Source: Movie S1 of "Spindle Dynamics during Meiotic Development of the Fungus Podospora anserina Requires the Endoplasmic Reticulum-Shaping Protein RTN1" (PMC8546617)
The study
The authors examine how the ER is organised in P. anserina, and what proteins of the reticulon and Yop1 families do in its hyphae and during sexual development, using fluorescent tags, gene deletions and microscopy.

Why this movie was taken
It is part of the basic description of the ER in vegetative hyphae, before the deletion mutants are introduced; no deletion is mentioned for this movie. It shows live confocal imaging of the distal region of a growing hypha, well behind the tip, where septa (cross-walls) divide the hypha into compartments. Green is ER-GFP, a GFP carrying the ER targeting and retention signals of the chaperone BiP. Red is FM4-64, a lipophilic dye, here labelling a septum. Top panel: ER-GFP and FM4-64. Bottom panel: the same field, ER-GFP merged with bright field. The printed clock is in seconds, from 0 to 46, over 14 frames (about 3.5 s apart on average). Scale bar 2 µm.

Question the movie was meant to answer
How is the ER arranged, and how does it behave over time, in the compartments on either side of a septum and at the septum itself?

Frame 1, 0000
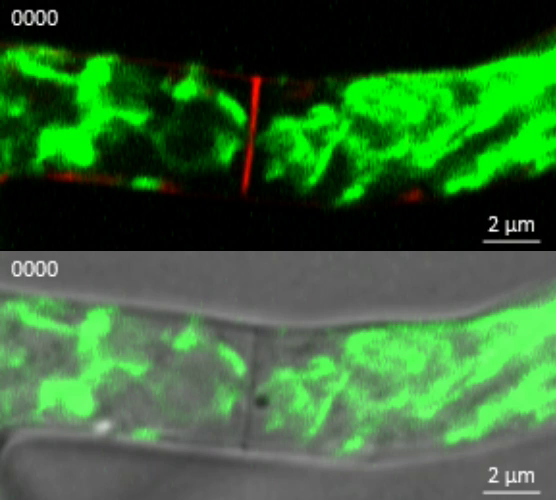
A septum divides this hypha of *Podospora anserina* into two compartments, each with its own ER arrangement. ER-GFP fills the ER lumen, so it reports where the membrane-bound network lies, while FM4-64 marks the cross-wall's membranes, with weaker signal along the cell periphery. In filamentous ascomycetes, septa usually keep a central pore that lets cytoplasm and organelles pass and can be plugged, often by Woronin bodies. The ER is normally a continuous, constantly remodelled system of sheets, tubules and nuclear envelope, shaped partly by reticulon and Yop1 proteins. The movie asks how this network behaves in the two compartments and whether it respects or crosses the septum.

At this moment the ER differs sharply across the wall. One compartment holds scattered patches joined by thin strands, some curving around rounded ER-poor spaces about 2 µm wide, probably vacuoles or nuclei. The other packs in broad sheets or bundles, many running obliquely or along the hypha and densest away from the septum; signal saturation there hides finer structure. ER approaches both septal faces, but none visibly crosses in this optical plane, where no pore is resolved. A small dark body beside the septum could be a Woronin body, though bright field cannot identify it.

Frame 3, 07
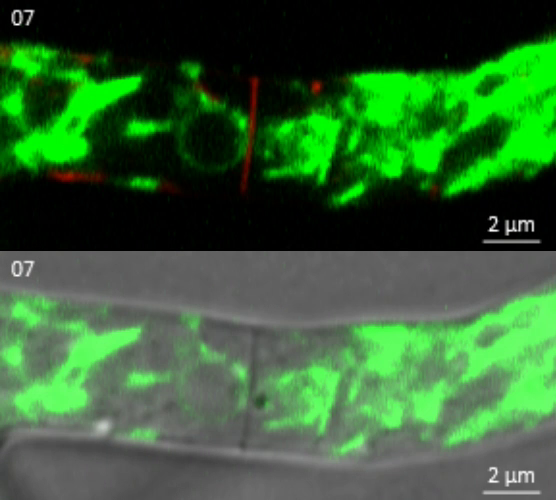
The ER remodels within seconds on both sides of the septum, while the wall and the dark body beside it stay put. In the sparser compartment, the large patches tilt into an oblique bar and a side arm separates from it in this plane by 3 s, then points toward a rounded body near the septum. A thin tubule running from the ER beside that body to a swollen end at the cortex is visible at 3 s. By 7 s the tubule has gone from this plane, through retraction, fusion or movement out of focus, but its swollen cortical end remains. That spot and a patch on the opposite cortex barely move, perhaps because they are tethered to the plasma membrane.

The rounded space, about 2.3 µm across, now has a thin, nearly continuous ER-GFP rim. This favours a nucleus bounded by its envelope, which in *Aspergillus* hyphae labels more faintly than peripheral ER (PMC3691152), although an ER-wrapped vacuole remains possible.

Across the wall, strands near the septum regroup into a compact patch, and gaps open in the denser ER. These differing local movements argue against simple bulk flow; cytoskeletal motors probably contribute. No ER visibly crosses the septum.

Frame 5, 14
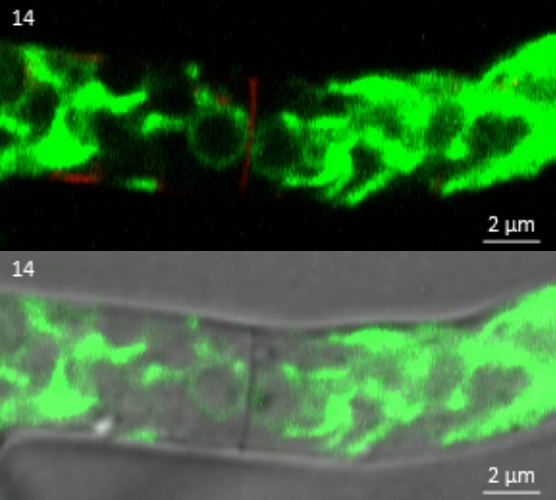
The ER on both sides of the septum keeps its main anchored pieces while the membrane between them is reshaped within seconds. In the sparser compartment, the oblique bar bends into an arch by 10 s. By 14 s it is a branched patch joined to the lower one by a tapering neck, as if the membrane were being drawn out by motors or local flow. The side arm reaches the ER-rimmed body through a faint strand, and the cortical patch still holds its place.

The rimmed body edges closer to the wall as its outline shrinks from about 2.3 to 1.9 µm. Directly opposite, the compact patch opens into a curved band around a rounded ER-poor space, whose faint rim now lies against the septum. The first body may be squeezing into a pore, as male nuclei do in the sexual hyphae of this species (PMC13556228), but it could equally be leaving focus while a separate nucleus or vacuole moves in. A faint rim alone cannot distinguish the two organelles, so I would soften the earlier preference for a nucleus. Nearby, an oblique cortical strand lengthens and joins deeper ER, while a long bundle farther away barely moves. Still, no ER visibly crosses the septum.

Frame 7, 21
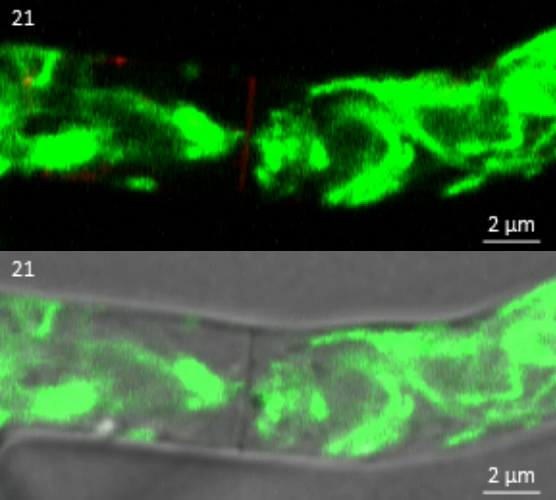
The ER now converges on the middle of the septum from both sides, the closest approach yet to a link between the compartments. On the sparser side, the ER-rimmed body loses its clear outline by 17 s, and a branched patch sends a curved strand to the wall. By 21 s a larger ER mass stands there, trailing an arched strand and tapering to a point at the septum. Directly opposite, a granular ER cluster has appeared beside the dark body.

This is what ER drawn toward, or through, a central pore would look like. Septal pores in vegetative *P. anserina* hyphae are about 200 nm wide (PMC13556228), too narrow to resolve here, and no continuous tubule is seen.

Beyond the cluster, a rounded ER-poor space now begins about 3 µm from the wall, cupped by a crescent; if it is the one formerly against the septum, it has been displaced inward. The inner ER around it shifts the same way by roughly 1.5 µm between 17 and 21 s. Flow through the pore, which I discounted earlier, is therefore plausible, alongside motor-driven transport or focal shifts. The cortical patch still holds its place, so it is probably anchored.

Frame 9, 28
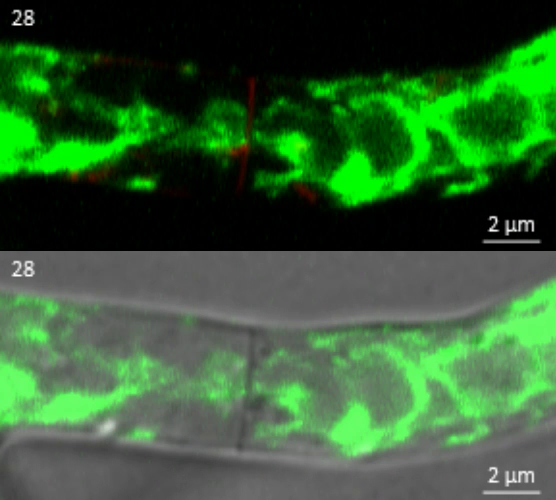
The convergence on the septum proves brief, and the ER there is replaced by rounder, fainter structures. By 24 s the tapered mass has gone from this plane, leaving an ER-rimmed body against the wall with a similar, smaller one opposite. By 28 s the first has blurred into diffuse ER, while a strand from a compact cluster reaches the other face at nearly the same level. ER-GFP also marks one spot about 0.5 µm long on the wall line itself where the two meet, although blur from the bright ER on either side could produce it. A body fading on one face as another sits opposite repeats the sequence of 10–17 s, so passage through a pore deserves consideration; dispersal or loss of focus remains possible, so its loss is not evidence of transfer.

A short FM4-64-positive structure now abuts the septum on the sparser side at this same spot. Across the wall another lies near the cortex and a third sits on the compact cluster. These are probably endosomal or vacuolar membranes.

In the dense compartment, ER now outlines two rounded spaces more clearly, suggesting that some apparent bundles are ER squeezed between large organelles. In the sparser one, the lower patch stretches into a band reaching toward the septum; its cortical patch still does not move.

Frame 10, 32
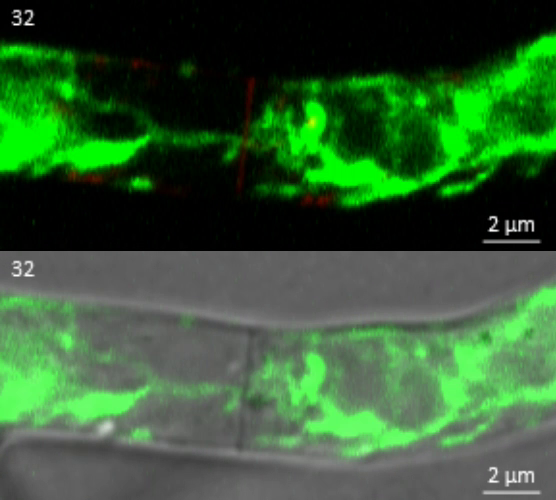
The ER in the sparser compartment now forms its clearest link to the septum: the lower patch narrows to a point and continues as a thin, nearly unbroken strand to mid-wall, where it forks. Granular ER meets the opposite face at the same level, with faint signal on the wall line itself, confined to one short stretch. This strengthens the case for a tubule threading a central pore, though the crossing remains unresolved. The dark body sits near this level, as expected of a pore-associated Woronin body.

The diffuse ER and FM4-64-positive structure beside the strand have gone from this plane. A fainter FM4-64 streak now runs from the same spot on the wall about 1 µm into the other compartment, so this membrane may have passed through the pore; a different membrane coming into focus is the alternative.

Across the wall, the compact cluster, still carrying its FM4-64-positive spot, becomes upright and shifts away from the septum by about 0.5 µm. The rounded spaces and thick ER beyond probably move 1 µm or more the same way, while the bright mass spreads along the cortex. Cortical patches in both compartments barely move, suggesting that inner ER and organelles are carried past anchored ER. Flow through the pore could also stretch the strand, but motor pulling or a focal shift could contribute.

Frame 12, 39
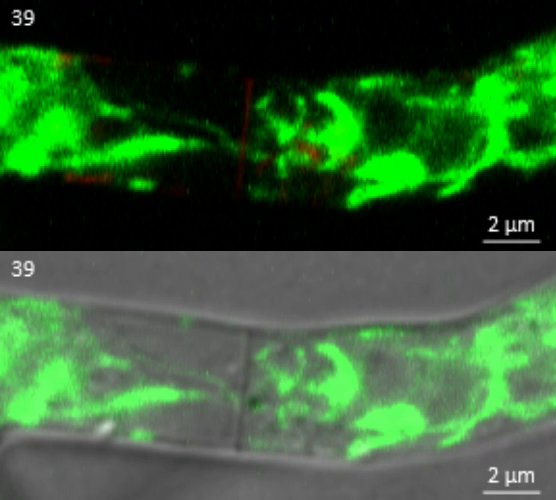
The inner ER on both sides of the septum now drifts the same way, toward the wall in the sparser compartment and away from it in the other. The sparser side's lower patch is drawn into a spindle pointing at mid-wall and advances by 1 µm or more. Across the septum, the compact cluster, rounded spaces and thick ER beyond shift about 1 µm deeper, while cortical patches and anchored strand ends stay put. This strengthens the case for cytoplasmic flow through a pore, although motors pulling in one direction could look similar.

The link itself is short-lived. By 35 s the strand has a gap, leaving an ER remnant at mid-wall opposite the dark body; by 39 s fine curved strands again converge on that site. Repeated convergence on one spot suggests a fixed pore, but a continuous crossing is still unresolved.

Past the wall, an FM4-64-positive structure stands about 1.6 µm from the septum at 35 s and about 2.4 µm at 39 s. It could be the streak that began at the wall, carried inward with the same drift. By then the cluster has opened into a crescent cupped toward the septum, with these membranes gathered in its hollow, and the cortical ER bundle thickens into a rounded mass.

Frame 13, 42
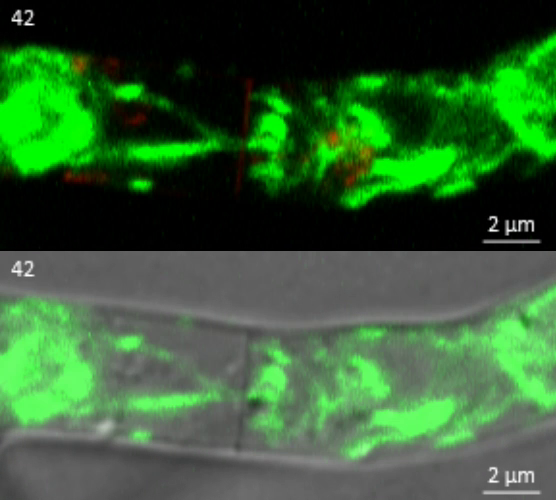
The ER now forms its most convincing bridge across the septum. On the sparser side, the spindle and a strand from a patch nearer the opposite cortex converge on mid-wall, and faint ER-GFP continues onto the wall line beside the dark body, about five times brighter there than along the rest of the wall. Directly opposite, bright ER has gathered against the other face. A tubule threading an open pore is the simplest reading, though the pore remains unresolved, blur from the bright ER could contribute, and the new ER could be the earlier granules regrouping or rising into focus.

The common drift continues at about 1 µm in 3 s. Beyond the wall, the crescent, its FM4-64-positive membranes and the thick ER all shift deeper, while a probable FM4-64-positive organelle on the sparser side advances toward the septum. Behind it, a broad ER mass that has been entering from farther along this compartment also moves up. Different membranes moving together favours bulk cytoplasmic flow, without excluding motors. The cortical ER bundle stretches deeper while its septum-facing end stays put, and nearby cortical patches barely move, so flow probably pulls inner ER against anchored ER.

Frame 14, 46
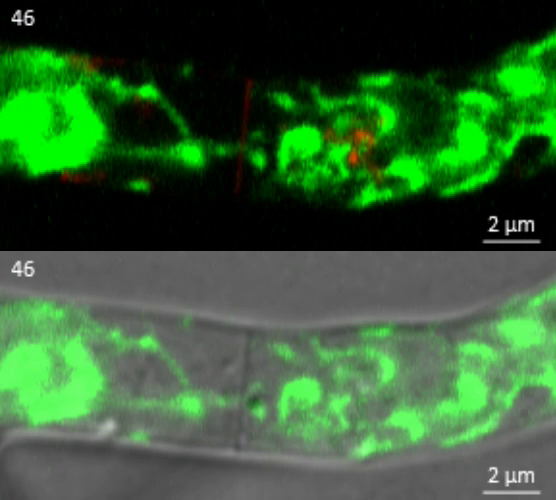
The ER link to the septum persists into this last frame while the membranes around it keep moving. On the sparser side, the spindle thins into a strand with a bright node about 2 µm from the wall. A straight strand from the patch near the opposite cortex joins it there, making a three-way junction, and faint beads continue to mid-wall, onto the wall line and into small pieces beside the dark body, with no clear gap at this resolution. The node may be the spindle's lumen gathered towards the septum, although a sheet tilting out of focus could look similar.

Across the wall, the bright ER has probably moved about 1 µm deeper and curved into a cap, leaving those small pieces behind, so it was not anchored at the wall. FM4-64-positive membranes shift the same way, and the thick ER breaks into separate masses, while cortical patches largely hold.

Over 46 s, the movie supports dynamic inner ER, more stable cortical ER and repeated convergence on one septal site. Passage through a pore is likely, but neither pore nor transfer is resolved.

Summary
The ER in this hypha behaves as two interlinked populations: a mobile inner network and small, steadier cortical pieces. At 0 s the compartments differ, with scattered ER patches and thin strands on one side of the septum and densely packed ER on the other. By 14 s ER-rimmed bodies, nuclei or vacuoles, face each other across the wall; the nearer one shrinks in outline and is lost by 17 s, and a similar pairing recurs at 24 s. ER converges on mid-septum around 21 s, then withdraws or leaves focus, and by 28 s ER outlines large rounded spaces in the dense compartment. A strand reaches mid-wall at 32 s, shows a gap at 35 s, and re-forms by 42–46 s. Inner ER in the dense compartment moves mostly away from the septum from about 14 s, in uneven steps of up to about 1.5 µm in 4 s. From about 28–32 s the sparser side clearly drifts the same way, toward the wall, joined by FM4-64-positive membranes, while cortical patches barely move. Bulk flow through a septal pore, motor pulling, or both could drive this. By 46 s a broad ER mass occupies the initially sparser side and the other side's ER has broken into separate masses, so the starting contrast was not fixed.

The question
The movie answers the question partly. It clearly shows how the ER is arranged and that it changes within seconds on both sides: 0, 14 and 28 s show patches and strands giving way to rims and broad bands around rounded spaces, and 39 and 46 s show spindles, fine strands and a junction. At the septum, ER approaches both faces and from 28 s repeatedly meets mid-wall sites within about 0.3 µm of one another, most convincingly at 32, 42 and 46 s. There, faint ER-GFP lies on the wall line itself over only about 0.4 µm. Passage through a central pore is the likeliest reading. However, pores in vegetative hyphae of this species are about 200 nm wide (PMC13556228), too narrow to resolve in this optical plane, blur from bright ER on both faces could mimic a faint crossing, and fluorescence alone cannot show lumenal exchange, so ER continuity between the compartments is not established.

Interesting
The cortical patch on the initially sparser side holds its place to within about 0.15 µm for 46 s while inner ER moves past it. This suggests an ER–plasma membrane contact. I am confident that it is stable, less so that it is tethered. Deleting tricalbin-type or VAP tethers, with TIRF imaging, would test this.

Inner ER and FM4-64-positive membranes drift together late in the movie, at about 1 µm in 3 s. An FM4-64-positive structure abuts one face of the septum at 28 s, a streak leaves the same spot on the other face at 32 s, and similar membrane lies deeper at 35–39 s. Passage through the pore is a moderately likely reading, limited by one plane and 3.5 s steps. Faster imaging in several planes would test it. Inert particles should follow flow but not motors; microtubule and actin inhibitors, or a mild osmotic gradient, would help separate the causes. A histone tag would show whether the rimmed bodies are nuclei.

A dark body stays about 0.5 µm from the septum at the level where the ER strand meets the wall at 46 s. It could be a Woronin body near an open pore, a guess from its position. Tagged HEX1, the Woronin body core protein, would identify it; photoactivating ER-GFP in one compartment, with electron tomography of the pore, would test whether ER passes beside it.

